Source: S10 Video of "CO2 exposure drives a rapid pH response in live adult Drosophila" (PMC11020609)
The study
The authors image a genetically encoded pH sensor, tpHusion, through the ventral abdominal cuticle of living, intact adult female flies given a pulse of CO2, and compare control flies with flies lacking the Imaginal disc growth factors (Idgfs).

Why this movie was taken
It is one of 11 control recordings (y w;; tpHusion). The fly is glued ventral side down in a glass-bottom dish used as a CO2 chamber. 100% CO2 is turned on at 1 min and off at 2 min. The sensor is expressed ubiquitously and tethered to the plasma membrane. Green is superecliptic pHluorin, brighter at higher pH; magenta is FusionRed, relatively insensitive to pH. The yellow outline marks the main-body follicle cells of an egg chamber where both intensities were measured. Single merged confocal panel, one frame every 15 s, printed clock 00:00 to 10:00 min:sec. Scale bar 50 µm.

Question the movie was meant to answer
Does the green signal relative to magenta in the follicle cells change during the recording, and if so, when and how?

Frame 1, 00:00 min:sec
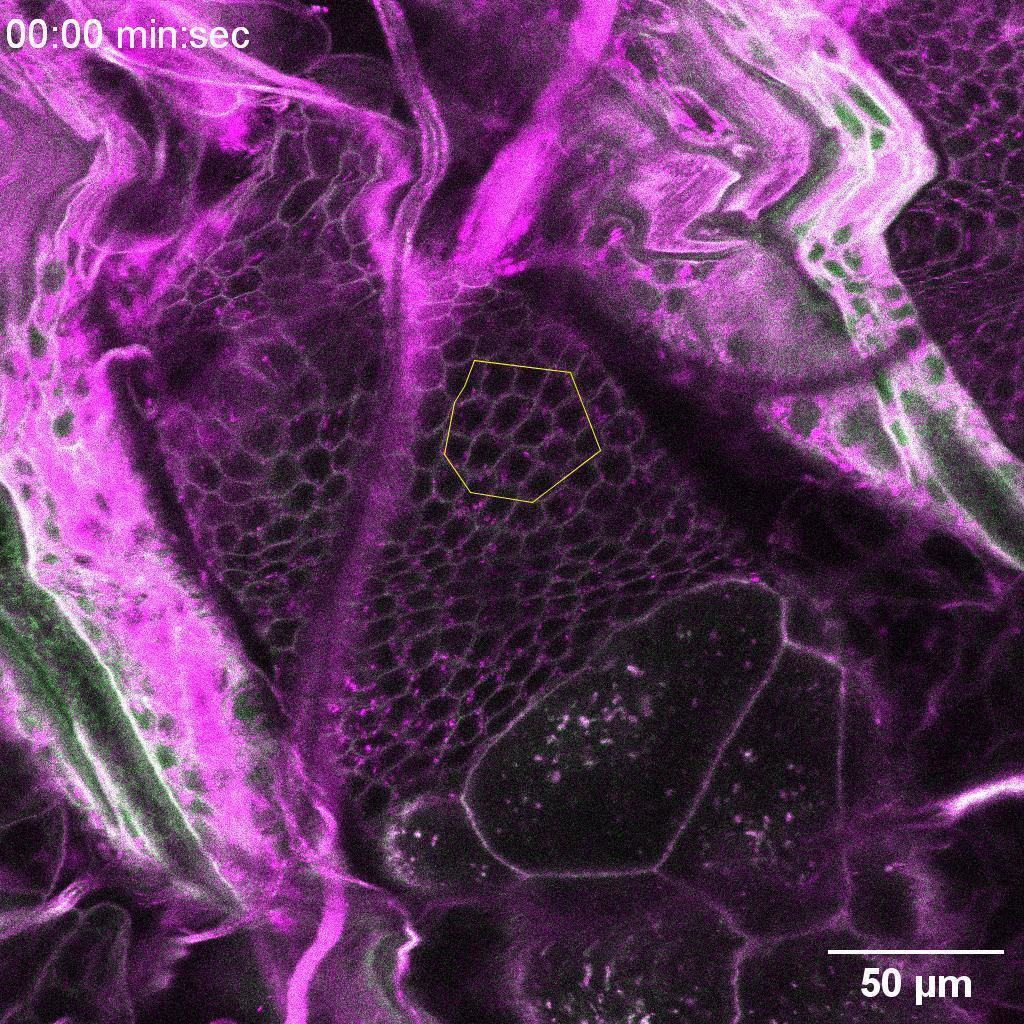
An egg chamber inside an intact female is being filmed through her abdominal cuticle, with the follicular epithelium seen face-on as a mosaic of polygonal cells. These somatic cells enclose the germline. Next to them, the much larger membrane-bounded compartments are nurse cells, which supply the oocyte. The brightly labelled bands around the chamber are probably abdominal body-wall tissue and muscle.

Cells normally hold cytosolic pH near neutral by buffering and by moving acid and bicarbonate across their membranes. The coming CO2 pulse should test this. CO2 reaches tissues through the spiracles and tracheae, crosses membranes readily and hydrates, with help from carbonic anhydrase, to bicarbonate and a proton. If acid loading outruns buffering and export, superecliptic pHluorin should dim relative to FusionRed, and recovery would show how the cells restore pH once CO2 leaves.

The chamber is now at its pre-CO2 baseline. The outlined main-body follicle cells form an intact sheet, and both fluorophores mark their borders, so pHluorin is not fully quenched at the membrane. FusionRed-dominated puncta in many follicle cells are probably acidic endosomes or lysosomes, where pHluorin is quenched but FusionRed persists. This single frame gives a starting ratio, not an absolute pH.

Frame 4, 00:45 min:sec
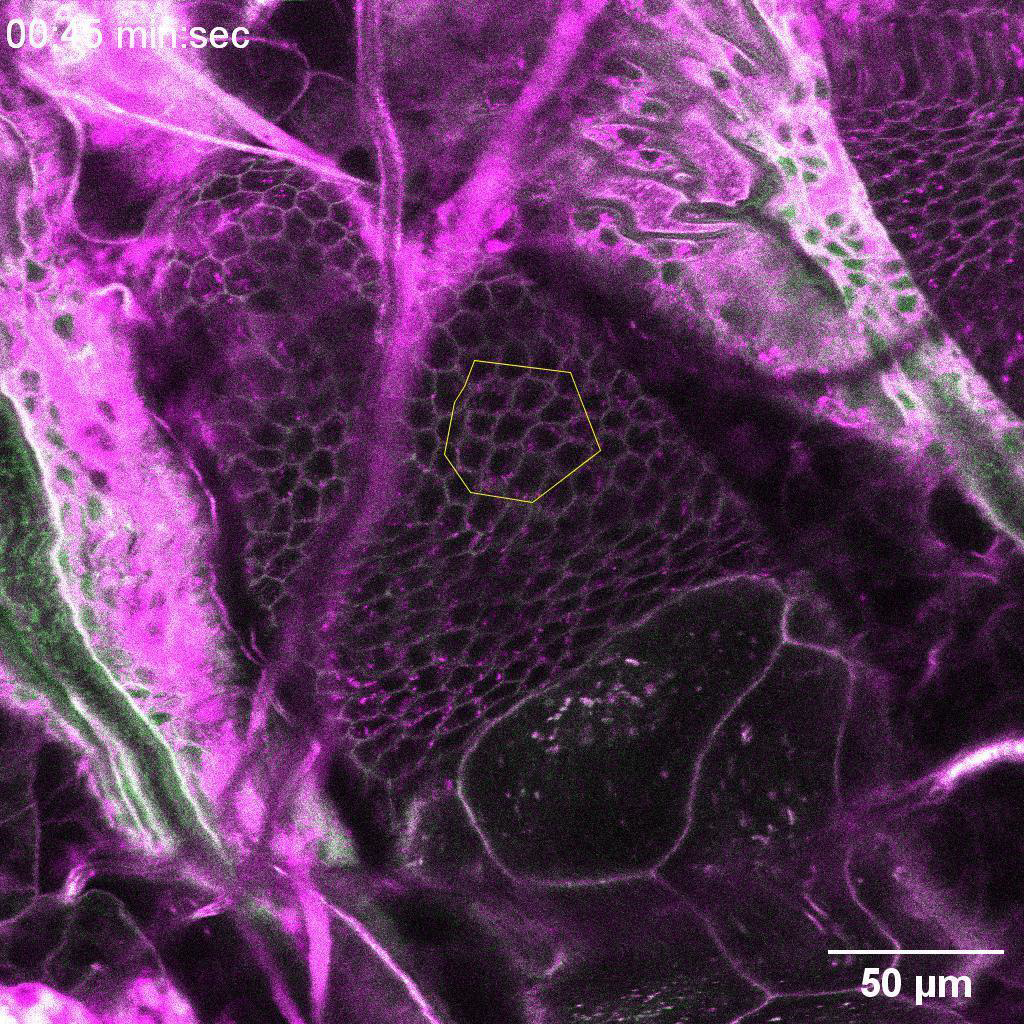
The main-body follicle cells are still holding their resting pH: CO2 has not yet been turned on, and their borders keep both pHluorin and FusionRed with no clear, sustained shift in balance by eye. This gives several baseline samples against which acid loading can be judged. The FusionRed-dominated puncta also persist, as expected if they are standing acidic compartments.

What does change is mechanical. The abdominal tissues and egg chambers shift back and forth between frames, and the boundary between two nurse cells goes from nearly straight to bowed. The awake fly is probably contracting her abdominal muscles, and the ovary's own muscle sheath, which is known to contract rhythmically, may add to this. Because the tissue moves during each scan, zigzag body-wall edges and stretched follicle cells cannot be read as true shape changes. The outline therefore samples slightly different cells and depths over time, making the pHluorin-to-FusionRed ratio more trustworthy than pHluorin brightness alone.

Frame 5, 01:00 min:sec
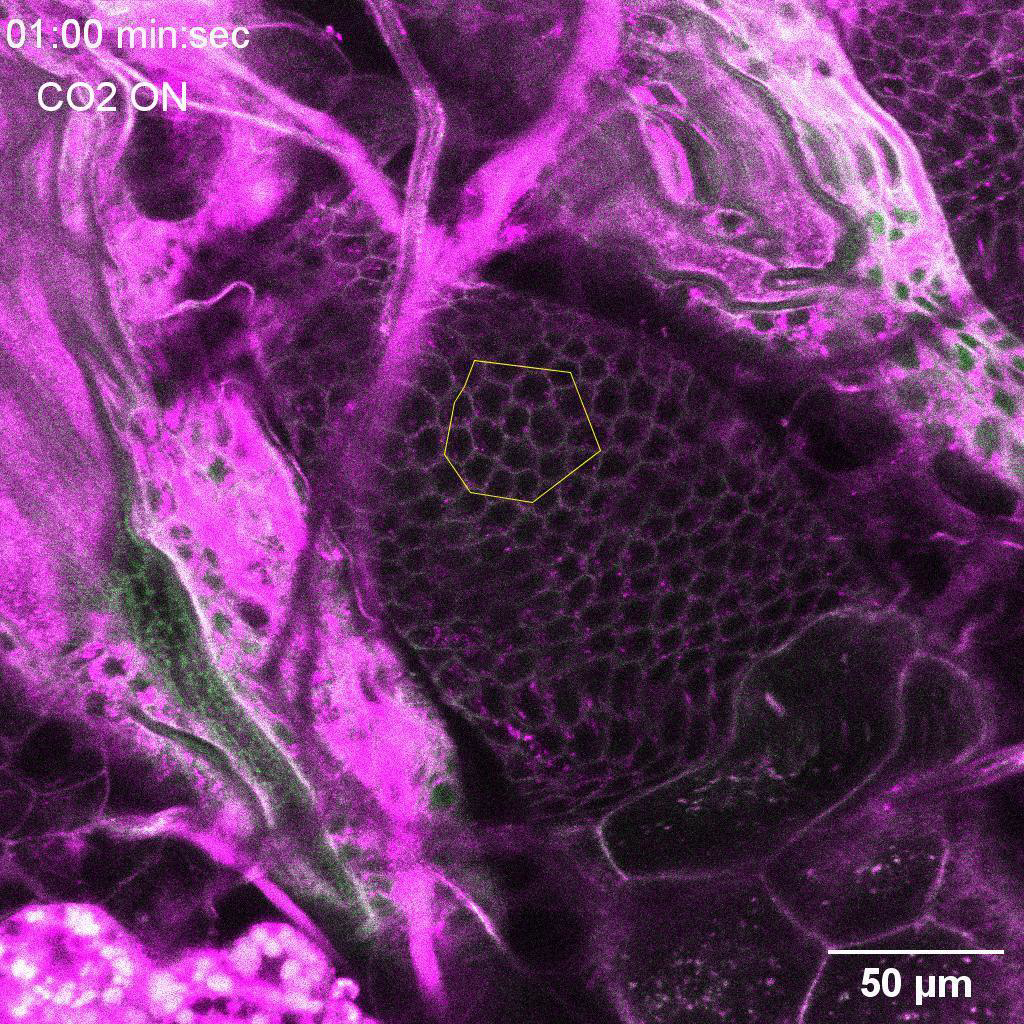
The outlined follicle cells have not acidified as CO2 comes on: pHluorin still marks their borders alongside FusionRed, and the ratio stays within its baseline range. For them this frame is effectively the last baseline sample. Elsewhere the fall may already have begun. Nurse-cell membranes lose roughly a sixth of their ratio and some flanking tissue also turns toward FusionRed, perhaps because these parts meet CO2 sooner or are scanned later in the same frame. Tissue movement makes this provisional. CO2 hydration is fast where carbonic anhydrase is present, so any lag probably reflects gas filling the dish and spreading through the spiracles and tracheae.

The fly is still moving. Her abdominal tissues have slid and much of the field is displaced by about 20 µm or more, so the fixed outline now covers different follicle cells. Many cells that looked stretched near the nurse cells are now more regular polygons, supporting motion during scanning rather than true elongation. FusionRed puncta look sparser within the outline, probably because another set of cells or another depth is in focus. In other work, CO2 paralyses flies by blocking neuromuscular glutamate receptors, so stilling would be an independent sign that it has arrived.

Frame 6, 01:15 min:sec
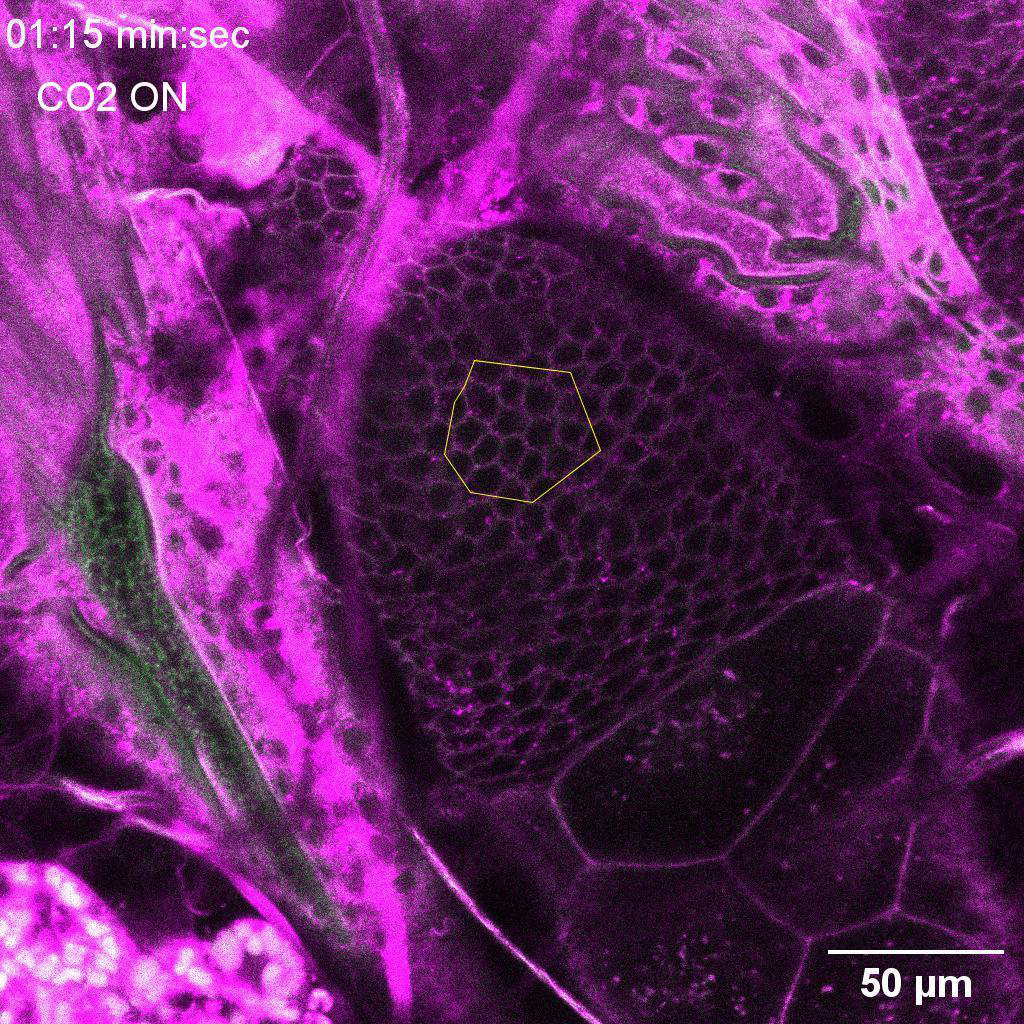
Acid loading is now clear in the follicle cells. pHluorin has weakened relative to FusionRed along their borders, most plainly outside the outline; within it the ratio is down by nearly a quarter and some pHluorin remains. Nurse-cell membranes and much of the neighbouring abdominal tissue fall further, from near-balanced signal toward FusionRed. A fall shared by somatic and germline cells fits CO2 entering through the tracheae, crossing membranes and releasing protons faster than buffering and acid export can compensate. One frame during motion is still provisional for the outlined cells, so the next should show whether the fall deepens. One elongated band beside the chamber keeps its green-channel signal, perhaps because it responds more slowly or that signal is partly autofluorescence.

The tissue has not clearly stilled: the egg chamber has shifted again, and the nurse-cell boundaries have straightened. CO2 may therefore be reaching the cells before paralysis is complete, although this displacement could have happened early in the 15 s interval.

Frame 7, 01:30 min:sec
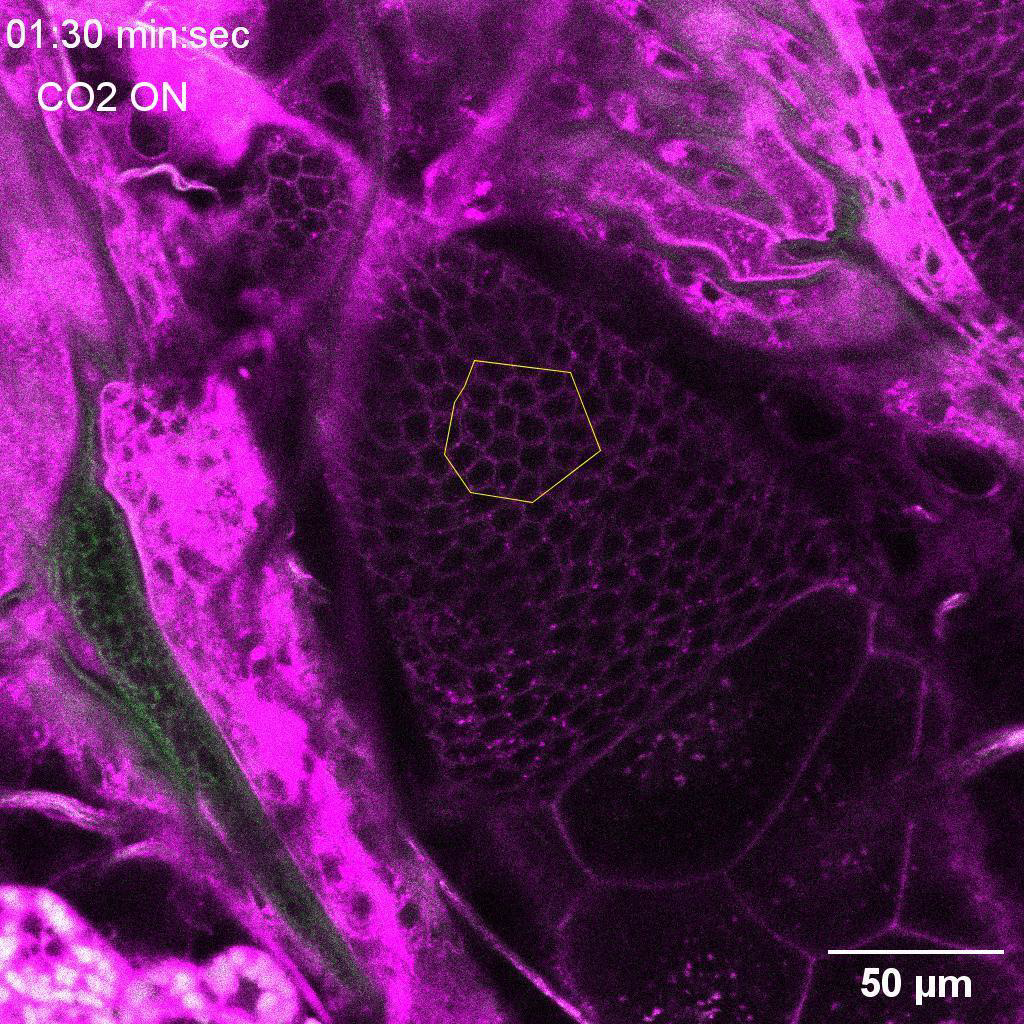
The follicle cells are acidifying further, which makes the fall first suspected at 01:15 a real response. Borders inside the outline that still carried some pHluorin are now almost entirely FusionRed-dominated. FusionRed still traces the same polygonal mosaic, so loss of focus or of membrane would not explain the selective dimming. Nurse-cell membranes and much of the abdominal tissue shift the same way, as expected if CO2 is dissolving throughout the body and its hydration is still releasing protons faster than cells can buffer or export them. With pHluorin this dim, further acidification will be hard to judge by eye.

The elongated band beside the chamber keeps its green-channel signal while its neighbours lose theirs, making autofluorescence more likely than a slow sensor response.

The egg chamber has moved only a few micrometres, but the adjacent abdominal tissue has slid and changed outline. Paralysis may be setting in, but this interval does not establish it.

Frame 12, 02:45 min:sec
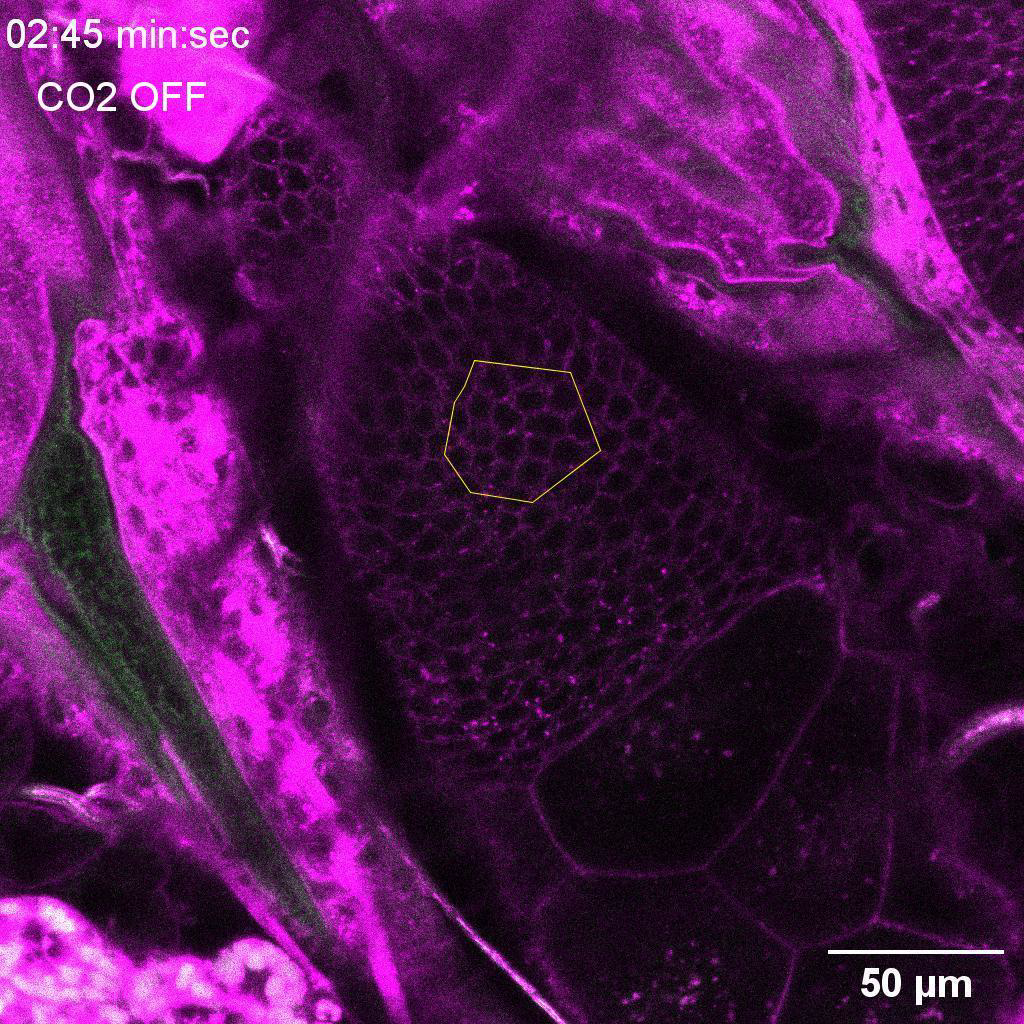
The follicle cells reach their most acid point around 02:00, as CO2 is turned off, and are now just starting back up. pHluorin relative to FusionRed falls from 01:30 to 02:00, stays near that minimum at 02:15, then rises slightly in each frame to 02:45, regaining about a tenth of what was lost. The step is too small to see easily, since borders are still traced almost only by FusionRed, but FusionRed is steady meanwhile, so focus does not explain it. The turn within tens of seconds of shutoff suggests that CO2 soon starts leaving and hydration begins to reverse; reduced ventilation in a paralysed fly probably slows this. FusionRed itself is about a fifth dimmer than before the gas, perhaps through depth or a little pH sensitivity, far less than the loss of pHluorin.

Abdominal tissues flanking the chamber follow the same course, falling to about 02:00 and edging up since. Nurse-cell membranes show no clear rise yet. The elongated band, though dimmer, keeps relatively more green-channel signal than its neighbours, still favouring autofluorescence.

The fly has largely stilled: jerks give way to a slow drift of a few micrometres per frame, and the same nurse-cell boundaries keep their form. This fits CO2 paralysis, still in force after shutoff.

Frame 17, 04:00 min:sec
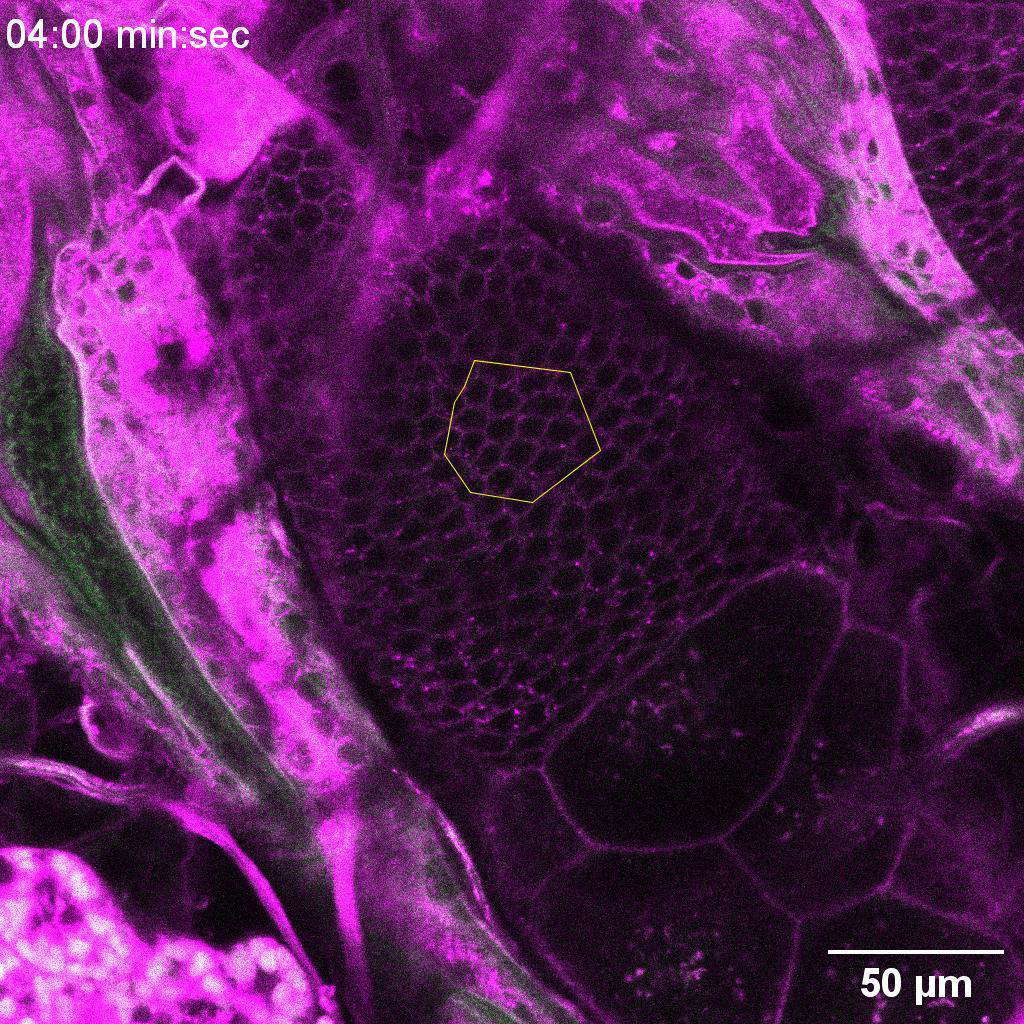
Recovery is under way in the follicle cells as well as in the abdominal tissues flanking the egg chamber. By 04:00 the follicle cells have regained about a third of their lost pHluorin-to-FusionRed ratio, rising a little in every frame since 02:45 as pHluorin brightens and FusionRed hardly changes. By eye their borders are still FusionRed-dominated because the sensor is faint here. In the brighter flanking tissues the gain is easier to see: pHluorin returns along their edges and then spreads inward, reaching roughly two-fifths to half of the lost ratio. The steady shared rise reflects increasing pH more than motion. CO2 is probably leaving through the tracheae, so its hydration reverses and consumes protons, with acid export possibly helping.

The flanking tissues are only modestly ahead. Nurse-cell membranes have regained about a quarter, so the germline may be slower, though they are faint. Round unlabelled inclusions suggest that some flanking tissue is fat body, rather than only body wall and muscle.

The slow drift continues until 03:45; then the flanking tissue shifts and changes outline, perhaps as muscle activity starts to return.

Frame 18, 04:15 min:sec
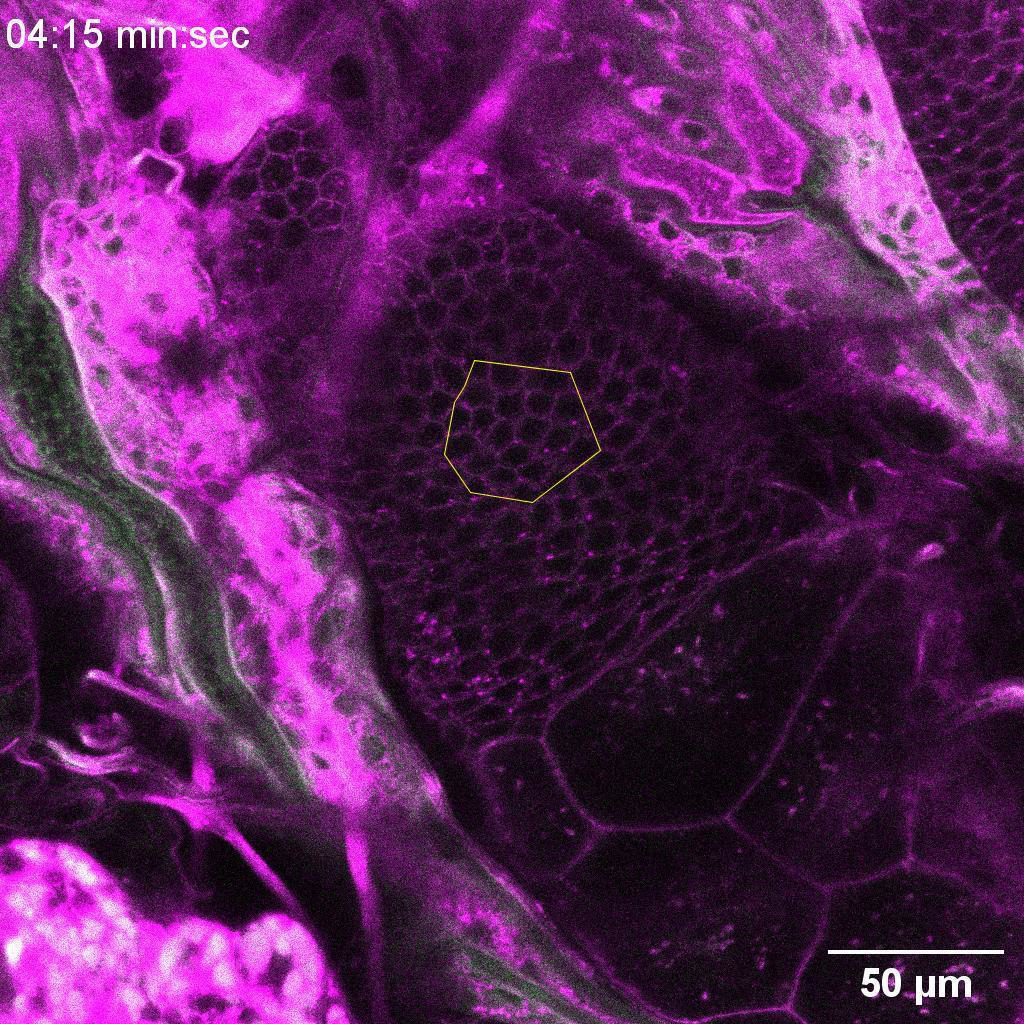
The fly's muscles are probably regaining activity while her follicle cells are still partly acidified. After the slow drift of paralysis, the tissues beside the egg chamber now move in different directions: the elongated, probably autofluorescent band goes from nearly straight to buckled, the neighbouring probable fat body bulges toward the chamber, and the nurse-cell boundaries change course. Such uneven bending fits local muscle pull or compression better than whole-body drift, though movement during scanning or a change in depth may exaggerate it. It strengthens the hint of returning activity at 04:00. If CO2 paralyses by blocking neuromuscular glutamate receptors, that block is probably easing as CO2 falls, and renewed abdominal pumping could speed its clearance.

Follicle-cell pH keeps climbing through the movement: the pHluorin-to-FusionRed ratio has now regained about two-fifths of its loss, although the borders still look FusionRed-dominated by eye. Flanking tissues have regained about half, with a small further rise. Movement therefore returns while ovarian pH is already recovering, not before it.

